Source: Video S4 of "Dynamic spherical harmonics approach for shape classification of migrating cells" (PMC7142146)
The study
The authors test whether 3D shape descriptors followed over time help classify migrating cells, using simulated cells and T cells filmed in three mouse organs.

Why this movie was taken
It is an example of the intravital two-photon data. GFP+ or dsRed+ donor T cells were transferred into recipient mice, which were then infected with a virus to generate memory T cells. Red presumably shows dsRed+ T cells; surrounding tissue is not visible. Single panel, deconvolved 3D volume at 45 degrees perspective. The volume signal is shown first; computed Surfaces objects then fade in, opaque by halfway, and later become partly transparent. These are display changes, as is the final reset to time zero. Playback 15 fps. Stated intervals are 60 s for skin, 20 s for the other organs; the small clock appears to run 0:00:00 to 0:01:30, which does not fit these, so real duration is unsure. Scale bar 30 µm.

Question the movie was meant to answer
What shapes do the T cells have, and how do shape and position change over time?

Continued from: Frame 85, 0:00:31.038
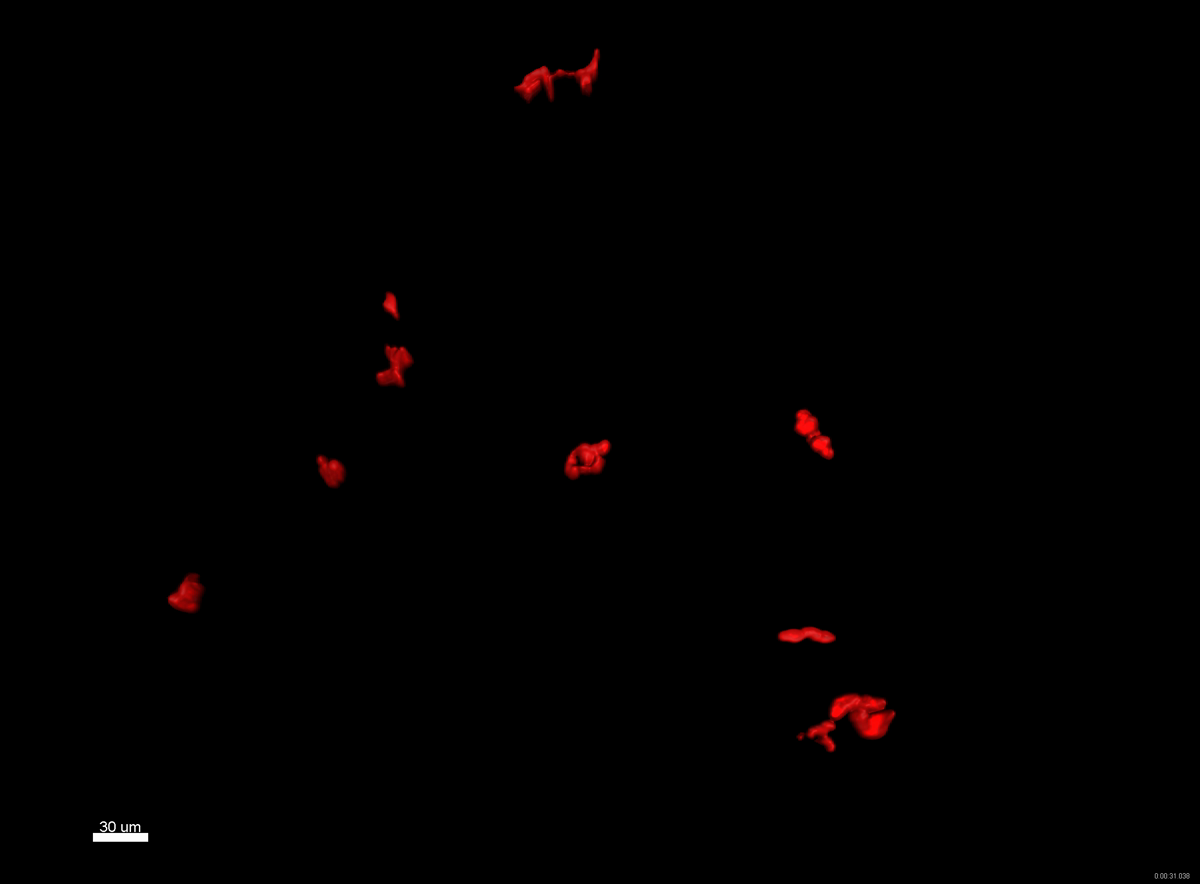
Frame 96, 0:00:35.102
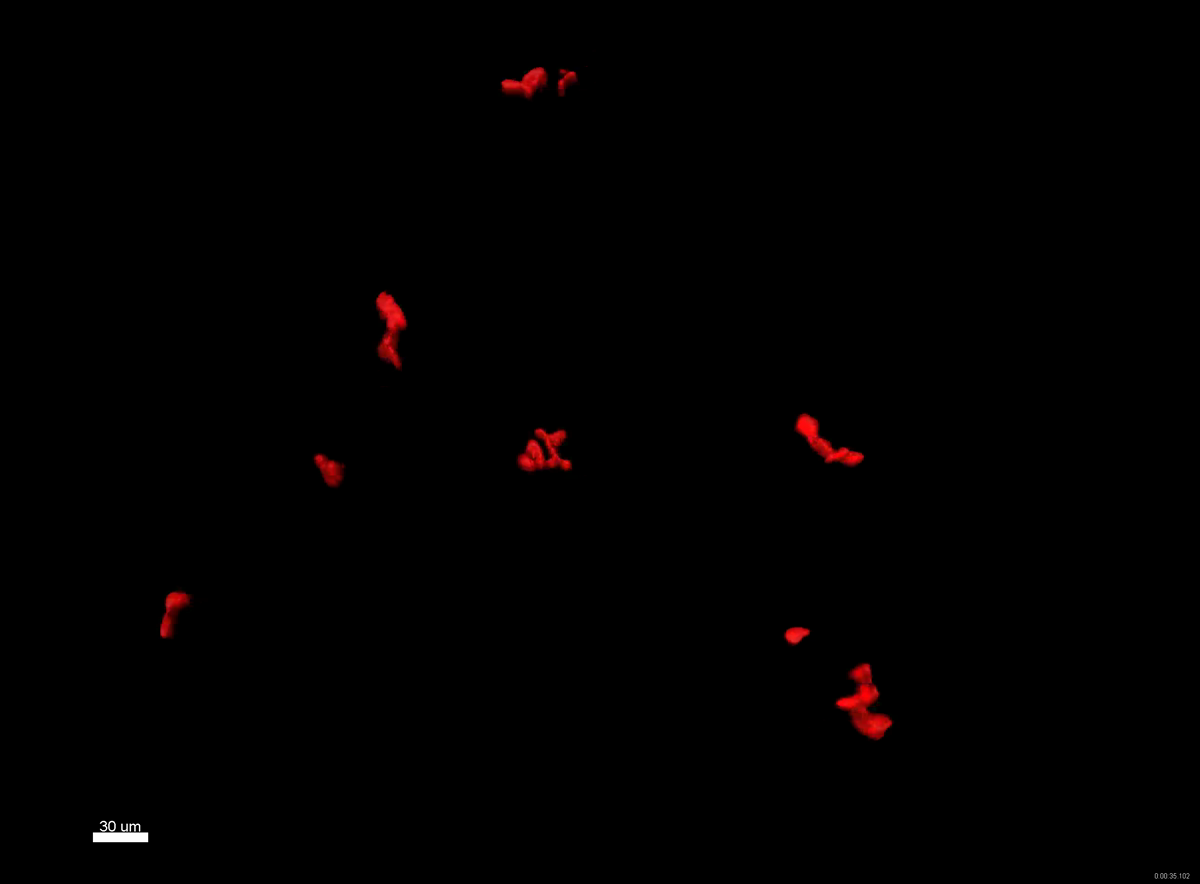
The T cells keep probing before committing, and the central cell opens its ring rather than staying wrapped around anything. It draws in the far arm, raises a spike on the opposite side and then splits into several thick arms, moving about 20 µm without settling on one front.

The brightest cell holds its far knob in place and pushes a bending process out of its near end, stretching from just over 30 to over 40 µm. The waist noted earlier gives way to a thin stalk, so the knob is probably an anchored rear, or one held in a tight gap.

The gliding rod shortens to about 12 µm, mostly early, by contracting, tilting or leaving the volume. The converged pair loses its thin piece, packs together, then extends lobes away from the viewer; its contact remains unresolved. The recent small entrant grows while its lobed neighbour folds its arms and moves up, leaving them end to end, possibly touching.

The bridge between the farthest cells breaks; one piece vanishes, then a small piece appears, so any contact was brief.

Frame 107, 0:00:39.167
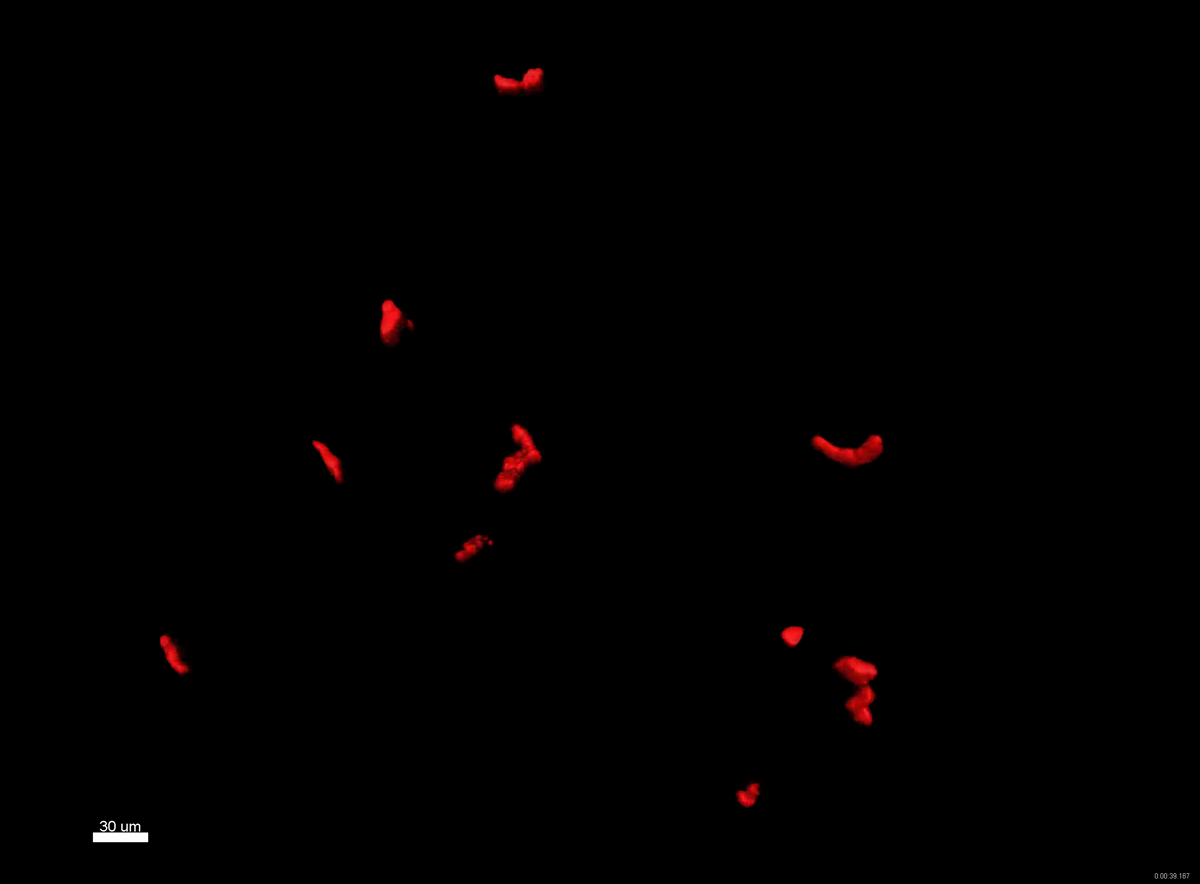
The T cells now turn probing into committed moves. The central cell draws in its extra arms, its loop closing last, and lines up into one bent rod about 35 µm long, so the many-armed state was temporary. The brightest cell empties its far knob into a near half that thickens and turns up, and both ends shift about 10 µm. This supports the knob being a held rear, probably released by myosin contraction. The cell nearest the edge goes furthest: its rear ends about where its front began, roughly 20 µm on. Its compact neighbour, the former arc-shaped cell, stretches into a spindle almost in place, while the former gliding rod stays rounded and still.

The converged pair shortens and narrows to a thin join, suggesting separation. Of the two end-to-end cells, the nearer part dwindles to a tail and disappears; it may have left the volume, slipped behind, or been a retracting arm of one cell.

The small far piece vanishes. Two cells enter and grow, one of them at the spot where the small single lobe had disappeared, so it may be that cell coming back.

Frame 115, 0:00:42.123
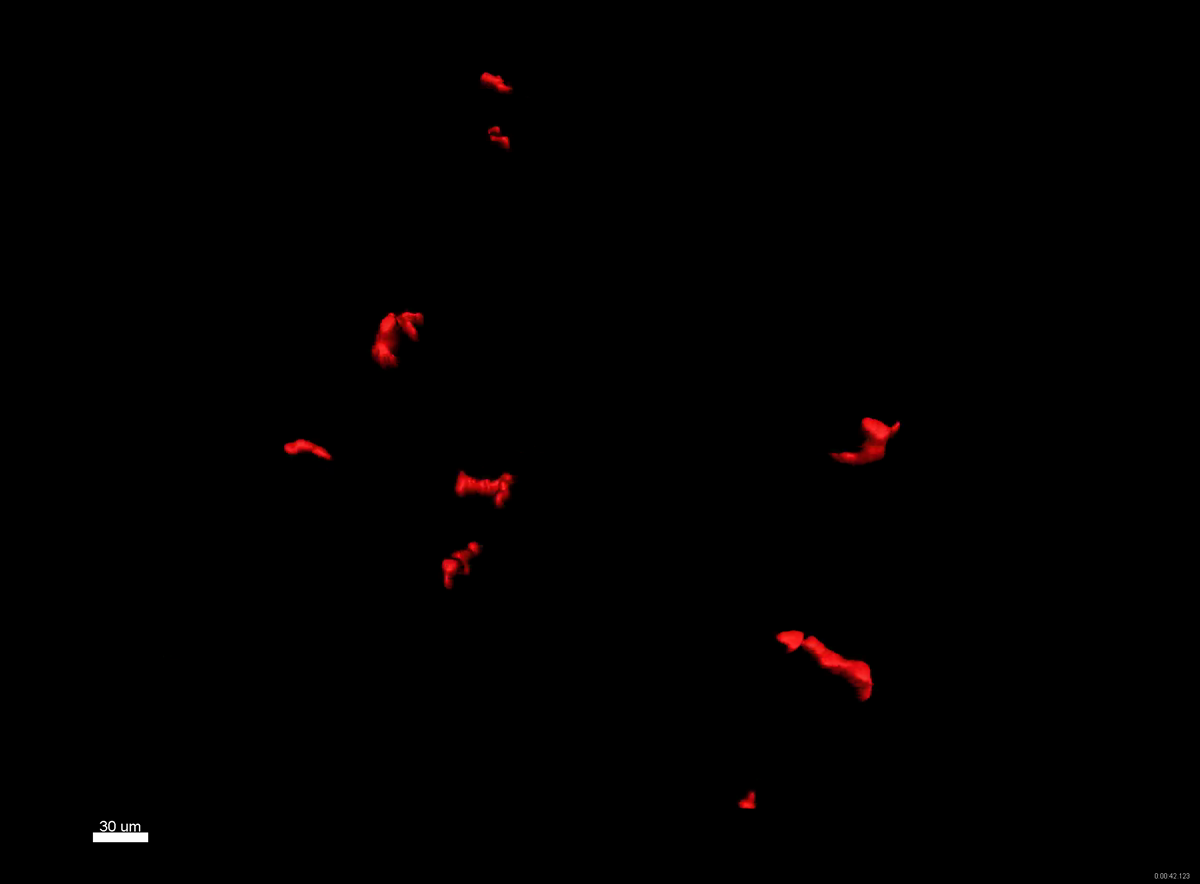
The T cells renew their search by giving up one axis and choosing another. The central cell draws its bent rod into a lumpy compact body, then stretches along a new, sideways axis into a bar about 30 µm long, with arms at one end. It shifts about 23 µm and keeps travelling the same general way, so it probably rebuilt its front rather than reversed. The brightest cell continues its turn: the raised end swells and grows a spike while the opposite tip withdraws about 10 µm, so the raised end is now the front.

The seemingly separating pair instead extends its far lobe as its near lobe is drawn in and the waist fills, giving one continuous body about 45 µm long. It now behaves like one cell, although a second could be hidden. Its tip reaches the rounded former gliding rod, which has barely moved; contact is possible.

The spindle, the former arc-shaped cell, sets out again along the route it used before, advancing 10–15 µm. The cell nearest the edge thins, and in the last image it and one of the two far fragments are absent; a gap in the reconstructed surface could explain this as well as exit. Another small far cell appears about 30 µm from the remaining fragment.

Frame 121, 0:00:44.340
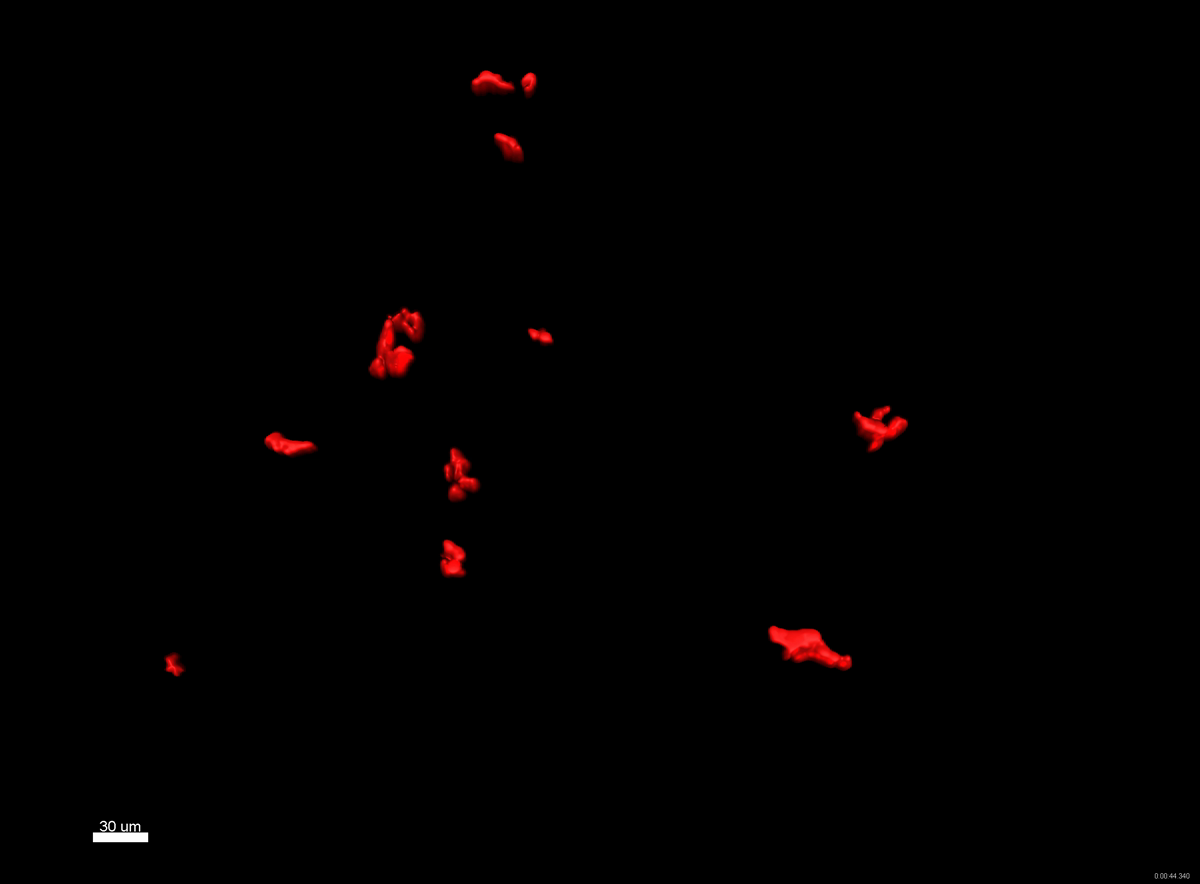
The T cells again separate rear retraction from choosing a front. The central cell's bar shows which end was which: it first loses the arms at one end, then draws that end in, while the opposite, plain end sprouts several lobes. That plain end was the true front, now splitting as if probing. The brightest cell also gives up its axis: it pulls in its long tip by about 20 µm and becomes a four-armed star. Its raised end gathered the body, but has not kept a single front.

The long cell draws in its near end by roughly 20 µm as its far part thickens over the former gliding rod, until no border is visible. Direct contact is more likely, though overlap in depth remains possible.

The slender spindle moves on about 10 µm with a thicker front. The branched cell nearby folds in its arms, while the arched cell grows a broad lobe near one end. The edge cell and a far fragment, absent one image earlier, return in the same places, so they had probably not left. The small near cell vanishes and one new small body appears, so some traffic through unseen depths probably continues.

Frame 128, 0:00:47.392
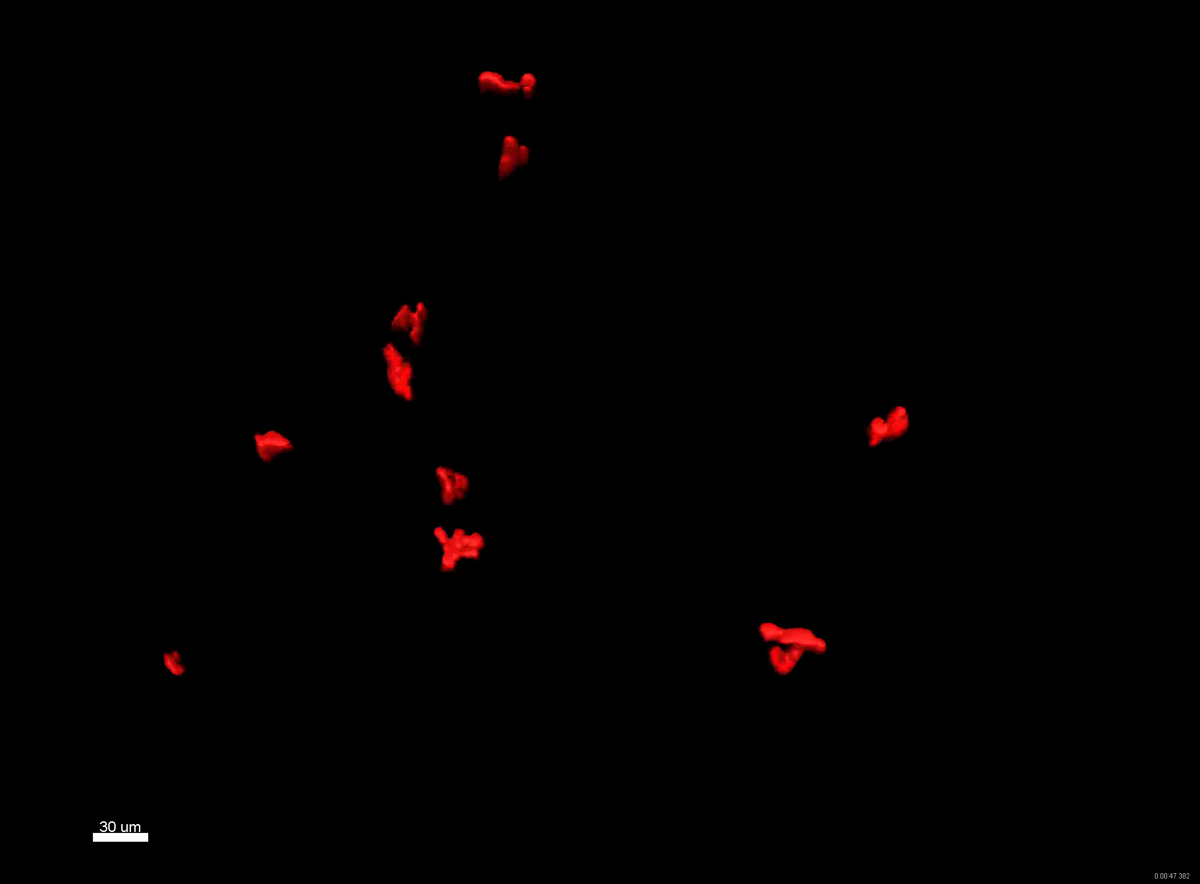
The T cells resolve several crowded forms, and the arched cell now looks more like two cells. It draws in its long side limb while its broad lobe pushes a process toward the viewer; the connection then disappears, leaving a forked far body and a near body about 30 µm long. Both are cell-sized, so two touching cells probably parted, although a bridge too thin to detect could remain. Similarly, the long cell over the former gliding rod withdraws one tip by about 15 µm as a curved lobe emerges beneath it, consistent with two overlapping cells separating or one cell sending out a side arm.

The four-armed cell gathers into a compact two-lobed body toward one arm, again abandoning rival protrusions. The slender spindle draws in its tail by over 10 µm while its thick end broadens, and it rounds up at the same spot where it paused on its first trip. The folded branched cell sprouts arms again as its neighbour pulls its lobes together, narrowing the gap without visible contact.

The two farthest pieces reconnect, by contact or a thin bridge; a small cell disappears, probably by exit.

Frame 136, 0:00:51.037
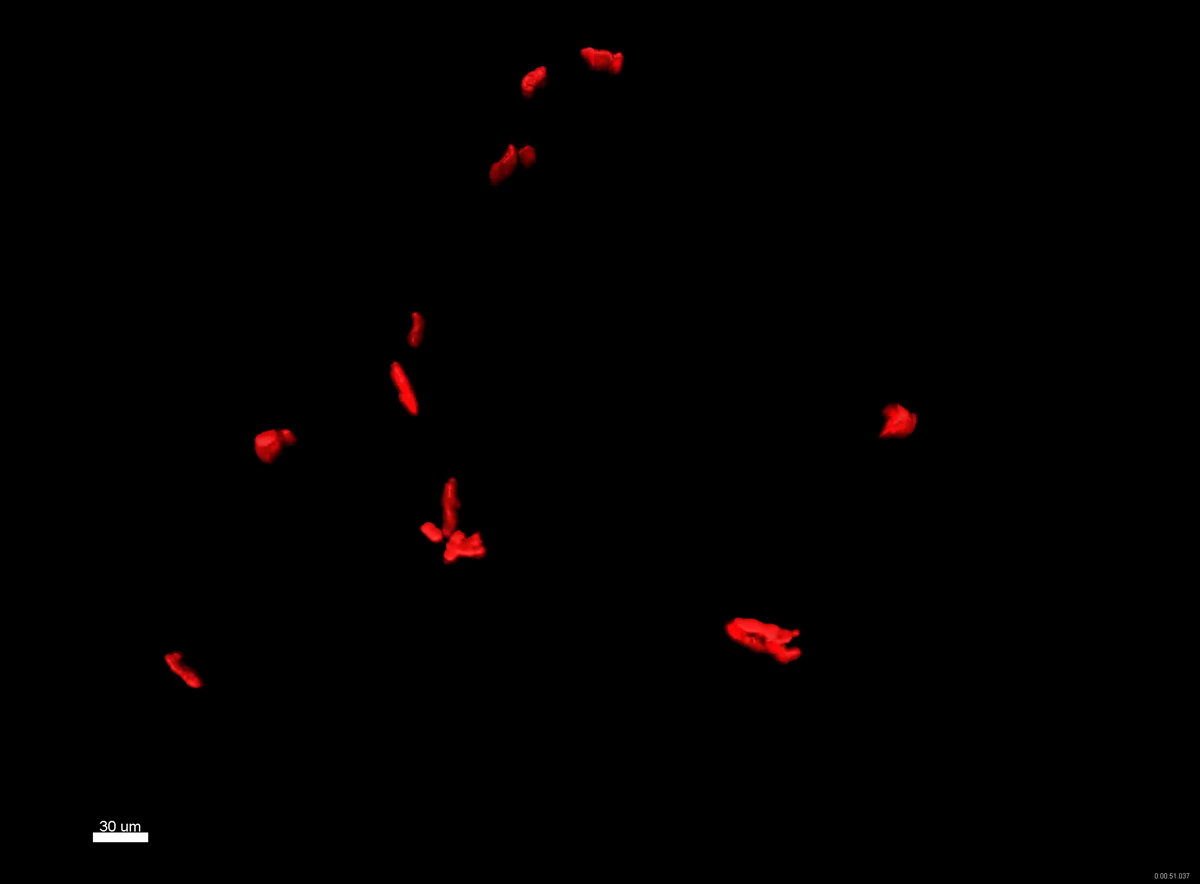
The T cells are replacing branched shapes with one long axis, and two neighbours now nearly meet. The cell beside the branched one draws in its side lobes and lengthens toward it from about 20 to 30 µm, until their tips appear to touch. The branched cell thickens the end of one arm while its neck thins and vanishes, leaving a rod about 15 µm long. A bridge below detection, a second cell or a shed piece are all possible.

The forked far body withdraws its side limb as the near body slims and moves 5–10 µm away, strengthening the case that the arched form was two cells. The overlapping pair shifts about 15 µm, advancing one end and retracting the other, and becomes two parallel strands joined at the front: perhaps two aligned cells, or one folded around an obstacle.

The small near cell extends one end with its rear held, while the two compact cells reshape in place. The farthest bridge breaks again and one piece vanishes; a new cell enters beyond.

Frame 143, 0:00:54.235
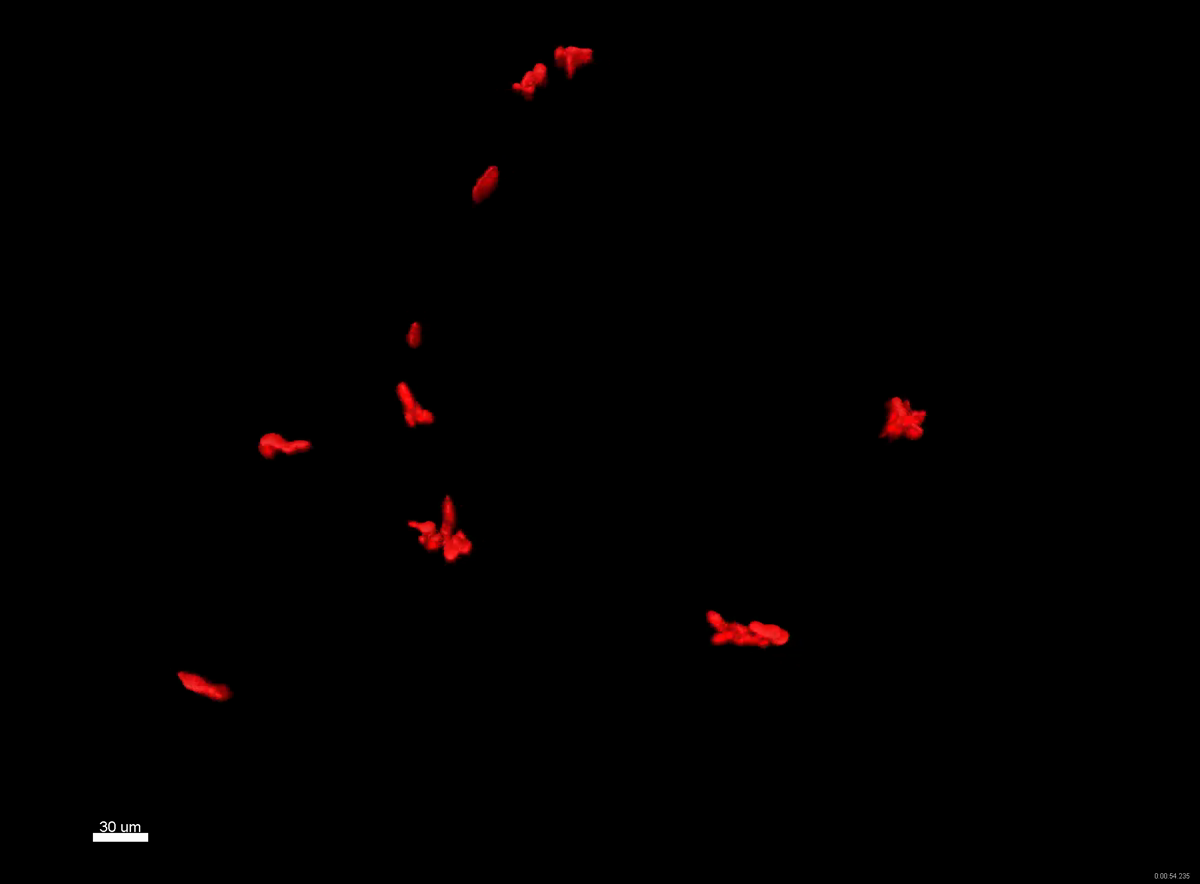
The T cells return to probing: several that had settled on one axis now fork. The near body from the former arch shortens and branches at its near end, while the far body gradually dwindles. In the overlapping pair, the leading end splits into two arms and advances about 10 µm as the opposite tips draw in. This fits one cell testing two paths or two cells diverging.

The small rod beside the branched cell sprouts several thin arms, so it is less likely to be a shed fragment. It joins the lengthened neighbour and the branched cell in one cluster, by contact, overlap or a rejoined bridge.

The isolated compact cells differ. The former arc-shaped one absorbs its knob, then sends a slender process back toward its starting site, reaching about 27 µm, as it did on its first return. The other grows arms almost in place.

The small near cell moves both ends 10–15 µm, freeing its held rear. A far cell advances about 17 µm and its adjacent small piece merges into its trailing end, probably a retracting tail. Beyond it, the two farthest cells sprout side arms.

